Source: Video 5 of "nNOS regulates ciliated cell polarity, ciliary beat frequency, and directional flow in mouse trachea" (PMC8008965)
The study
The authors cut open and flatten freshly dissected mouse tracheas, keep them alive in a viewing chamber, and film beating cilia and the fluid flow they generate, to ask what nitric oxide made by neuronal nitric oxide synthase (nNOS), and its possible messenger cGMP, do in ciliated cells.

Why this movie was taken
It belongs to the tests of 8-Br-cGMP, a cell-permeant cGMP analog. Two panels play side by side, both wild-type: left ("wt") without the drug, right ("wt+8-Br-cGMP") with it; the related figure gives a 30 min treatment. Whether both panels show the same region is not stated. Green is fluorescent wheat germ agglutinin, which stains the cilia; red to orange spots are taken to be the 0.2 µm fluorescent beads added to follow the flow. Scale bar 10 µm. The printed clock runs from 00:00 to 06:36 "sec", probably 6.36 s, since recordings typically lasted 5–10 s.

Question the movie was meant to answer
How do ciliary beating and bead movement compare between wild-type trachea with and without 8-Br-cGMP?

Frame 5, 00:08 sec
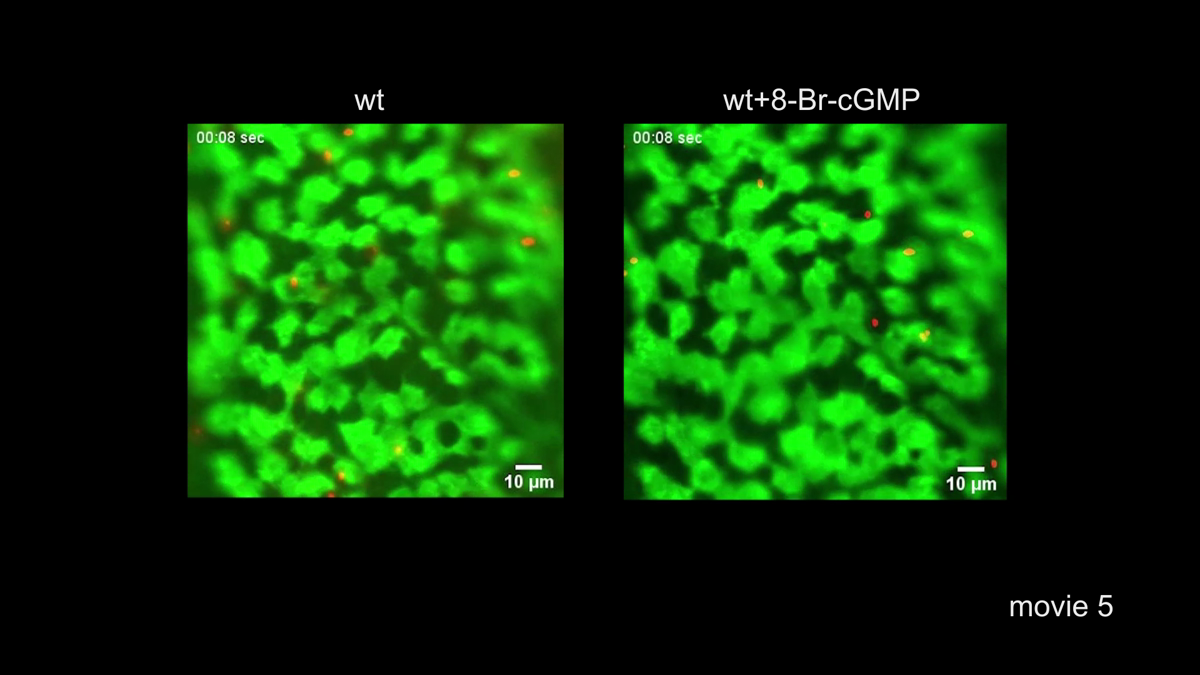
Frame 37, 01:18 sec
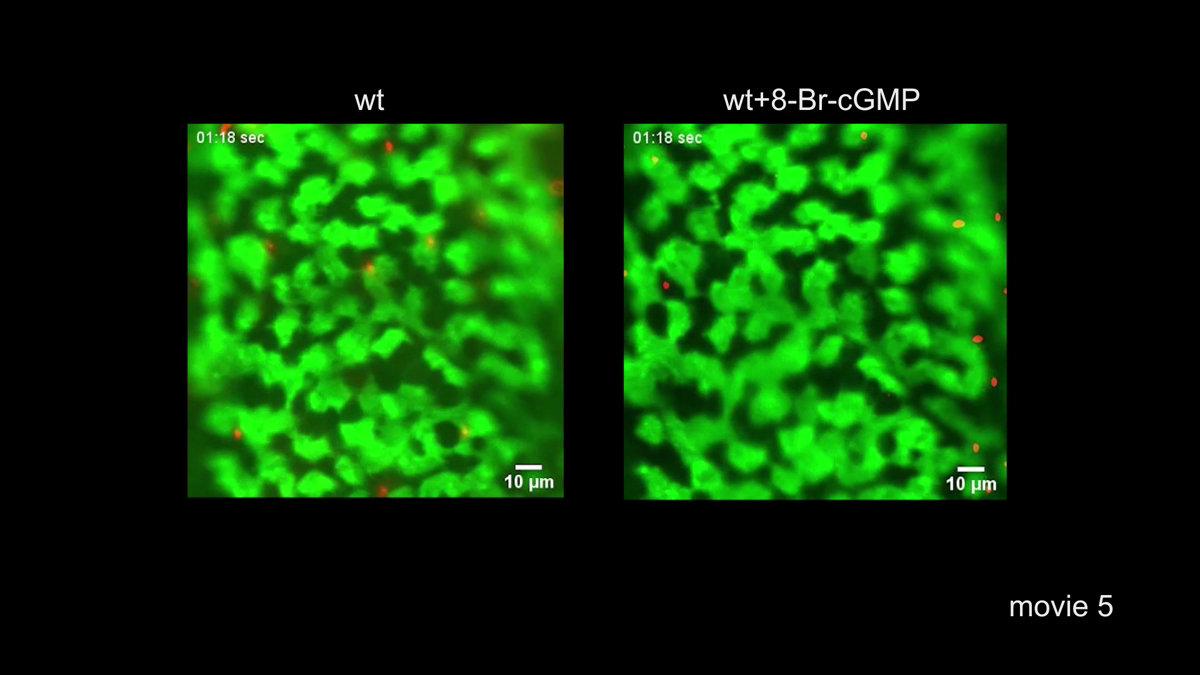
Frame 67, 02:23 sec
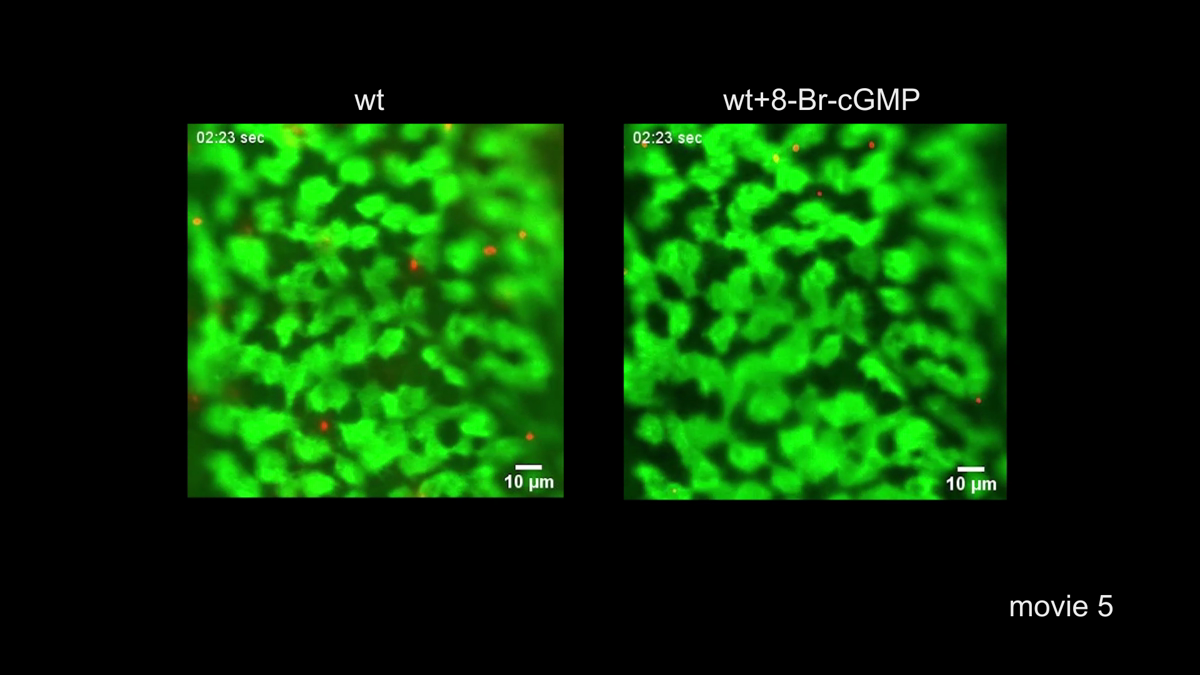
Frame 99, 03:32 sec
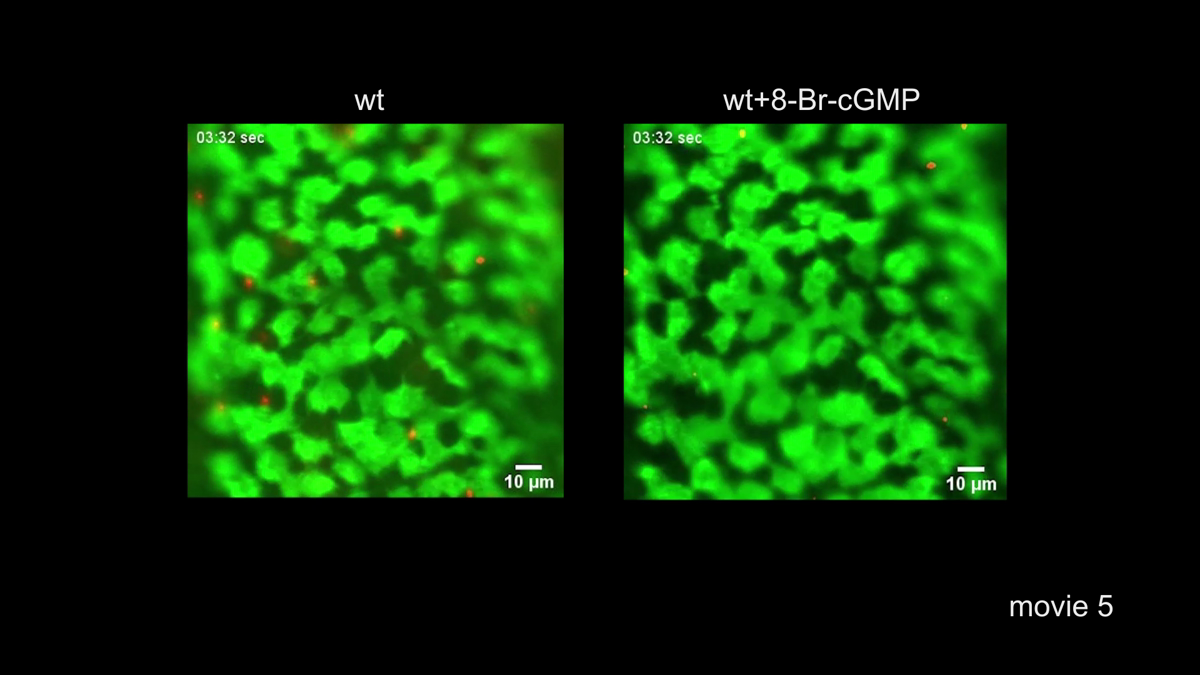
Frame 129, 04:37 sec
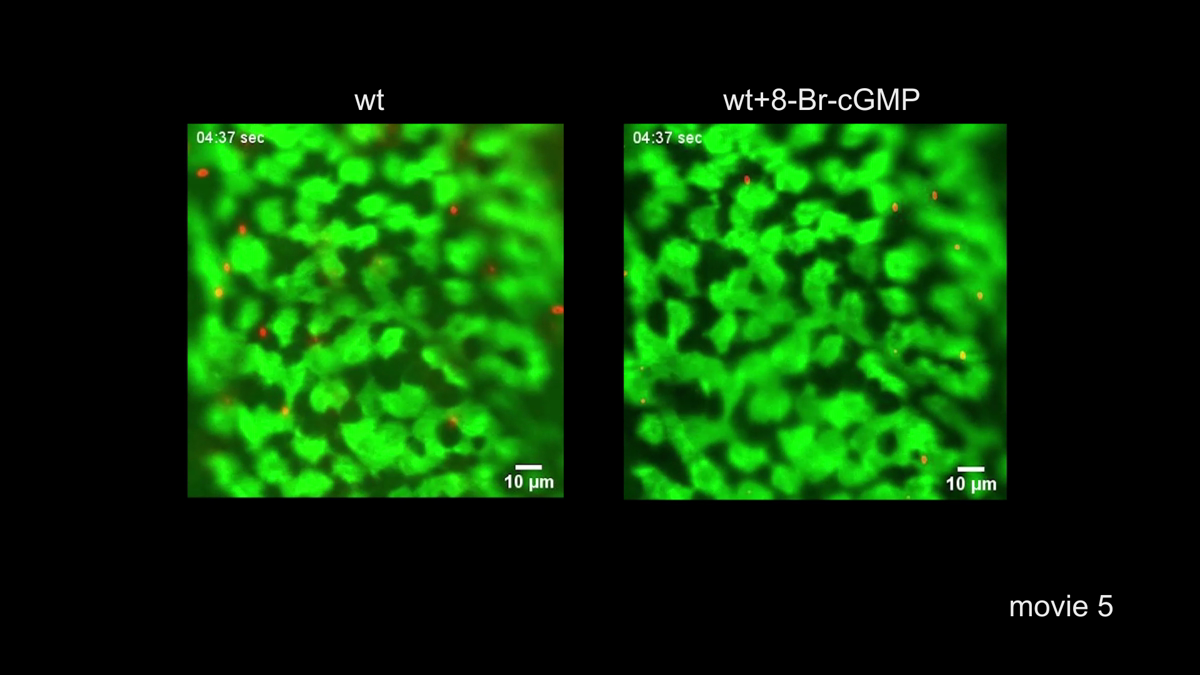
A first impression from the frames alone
Transport doubles although typical beat frequency rises only about a fifth. Measured bead speed in the notes is about 30 µm/s untreated and 63 µm/s treated (hundredths assumed), and treated beads were faster in 26 of 29 matched places, while typical frequency rises only from about 9.5 to 11.5 Hz. The ratio does not depend on the clock unit if both panels share a frame rate. Inference: stroke amplitude, metachronal coordination, loss of slow drag-producing cells, or thinner fluid or mucus contributes beyond frequency. Bead height and one recording per condition are the main weaknesses.

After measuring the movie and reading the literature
Flow rises more than beat rate, height unmatched
In this one movie of mouse windpipe lining, tracer beads above drug-treated tissue move about 1.7 to 2 times faster although cilia beat only about 1.25 times faster, but the beads in the two halves are not equally in focus, so the extra speed cannot be credited to better cilia strokes.

How much fluid cilia push depends on beat rate, stroke shape, coordination and the height at which flow is read. The first reader saw bead speed double with 8-Br-cGMP while beat rate rose by a fifth. Height, stroke amplitude and vehicle cannot be tested in these files, so the cause stays open.

The measurement stands for one field. The panels show the same cells (correlation 0.88). Median bead speed is 31 um/s without drug and 63 with it (41 and 37 tracks), taking the clock, which rolls over at 60, as hundredths. Treated beads are faster in 28 of 32 matched places, median ratio 1.73, track bootstrap 1.33-1.95. Mean beat frequency rises 1.27-fold, bootstrap 1.20-1.35. The excess is about a third, and the two intervals just touch.

Frequency changes more in spread than in median. Untreated, a third of the area beats below 6 Hz; with drug 2.5% does. Slow areas gain most and the fastest do not gain. Losing slow cells could lift transport, but local speed follows local frequency only weakly and local gains do not correlate. Short-range coherence does not rise, and bead wobble at beat rate is equal.

Height is the main obstacle. Untreated beads are blurrier, with halos and haze. Among them, sharper ones run about 1.35 times faster, as large as the excess. Against this, the sharper half still gives 1.84 (n=13) and the treated panel shows the opposite trend. Focus is a possible, unproven explanation.

In 4 of 4 other stimulation movies flow gain exceeds mean-frequency gain, which speaks for a real excess. But only one is wild-type, with different fields, and the knockout baselines have little directed flow or near-stuck beads.

The paper's pooled values point the other way: 1.46-fold flow against 1.57-fold frequency here, about 1.5 for both in sequential wild-type recordings, and no clear excess in 4 of 4 stimulations; pooled ODQ does fall further in flow. The authors attribute flow mainly to frequency. Other mouse trachea studies find near-proportional gains.

Verdict: the numbers are confirmed for this clip; no contribution beyond frequency is demonstrated. A decisive test is bead speed against measured height over the same cells before and after drug or vehicle, with frequency maps.

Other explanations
(1) Slow cells recruited and rates evened out, so fewer cells drag: about 0.2. For: blocks below 6 Hz fall 33% to 2.5%. Against: within the untreated panel local speed follows local frequency weakly (34 tracks, rho 0.20-0.29; slow fraction -0.26 to -0.32; none significant), within the treated panel not at all (35 tracks, rho -0.10 to 0.00), and flow gain does not follow frequency gain (32 places, rho 0.12-0.17). No positive control; flow integrates over many cells, so underpowered.
(2) Larger or more asymmetric stroke: about 0.1. Not measurable: green clipped in 5-8% of pixels; modulation 8.0 v 9.1 grey levels; bead wobble in the beat band 0.40 v 0.41 um along the flow (25 and 12 tracks), no support.
(3) Better coordination: about 0.05. Coherence 0.38 v 0.35 at 6 um and 0.18 v 0.17 at 13 um, floor 0.10: short-range coherence is detected and does not rise. Neighbour frequency mismatch at 12 um does shrink, 3.1 to 1.3 Hz, which favours (1) or (3).
(4) Thinner fluid or mucus, pump flow, vehicle or elapsed time: about 0.15, untested. Stated pump speed 5 um/s is too small alone for a 31 um/s gain.
(5) Hidden frequency rise by aliasing: unlikely; treated peak is 0.25 cycles per frame, half of Nyquist.

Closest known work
Nearest: PMC8008965 (opened), same tissue and drug, both quantities rise about proportionately; what is left as new is one clip's excess and the narrowing of wild-type beat rates in one field. PMC2654158 (opened, abstract and introduction passages): mouse trachea, serotonin, 8.9 to 17.0 Hz (1.9-fold) and 38.9 to 83.4 um/s (2.1-fold); near proportional, different agonist. PMC3953516 (opened, passages): TNF-alpha raises both, correlated r=0.83. PMC9080152 (opened, passages): glycopyrronium on mouse trachea, flow 8.63 to 11.85 um/s, frequency 13.48 to 18.75 Hz, amplitude unchanged; proportional, and measures the amplitude lacking here. PMC8827335 (opened, passages): similar frequency (10-15 Hz) in six species with several-fold different transport, so frequency alone does not set transport. PMC4588039 (opened, keyword hits only): the hits concerned Paramecium. Not opened, abstracts only: PMC11444503 (metachrony drives transport), PMC11312401 and PMC7312665 (stroke distance is regulated as well as frequency).

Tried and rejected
Clock unit as the cause: ratios unaffected. Duplicate frames and drift: none. Harmonic confusion: dominant, lowest-peak and centroid frequency give 1.25-1.31 by mean. Local flow against local frequency: null, underpowered. Coherence gain: none. Panel blur as the cause of the halo: blurring treated frames by 1.4 px leaves 0.15 against 0.43. Focus as the whole answer: not established, as the sharper half of untreated beads still gives 1.84. A search for an older report of transport rising more than frequency found none in the open set.

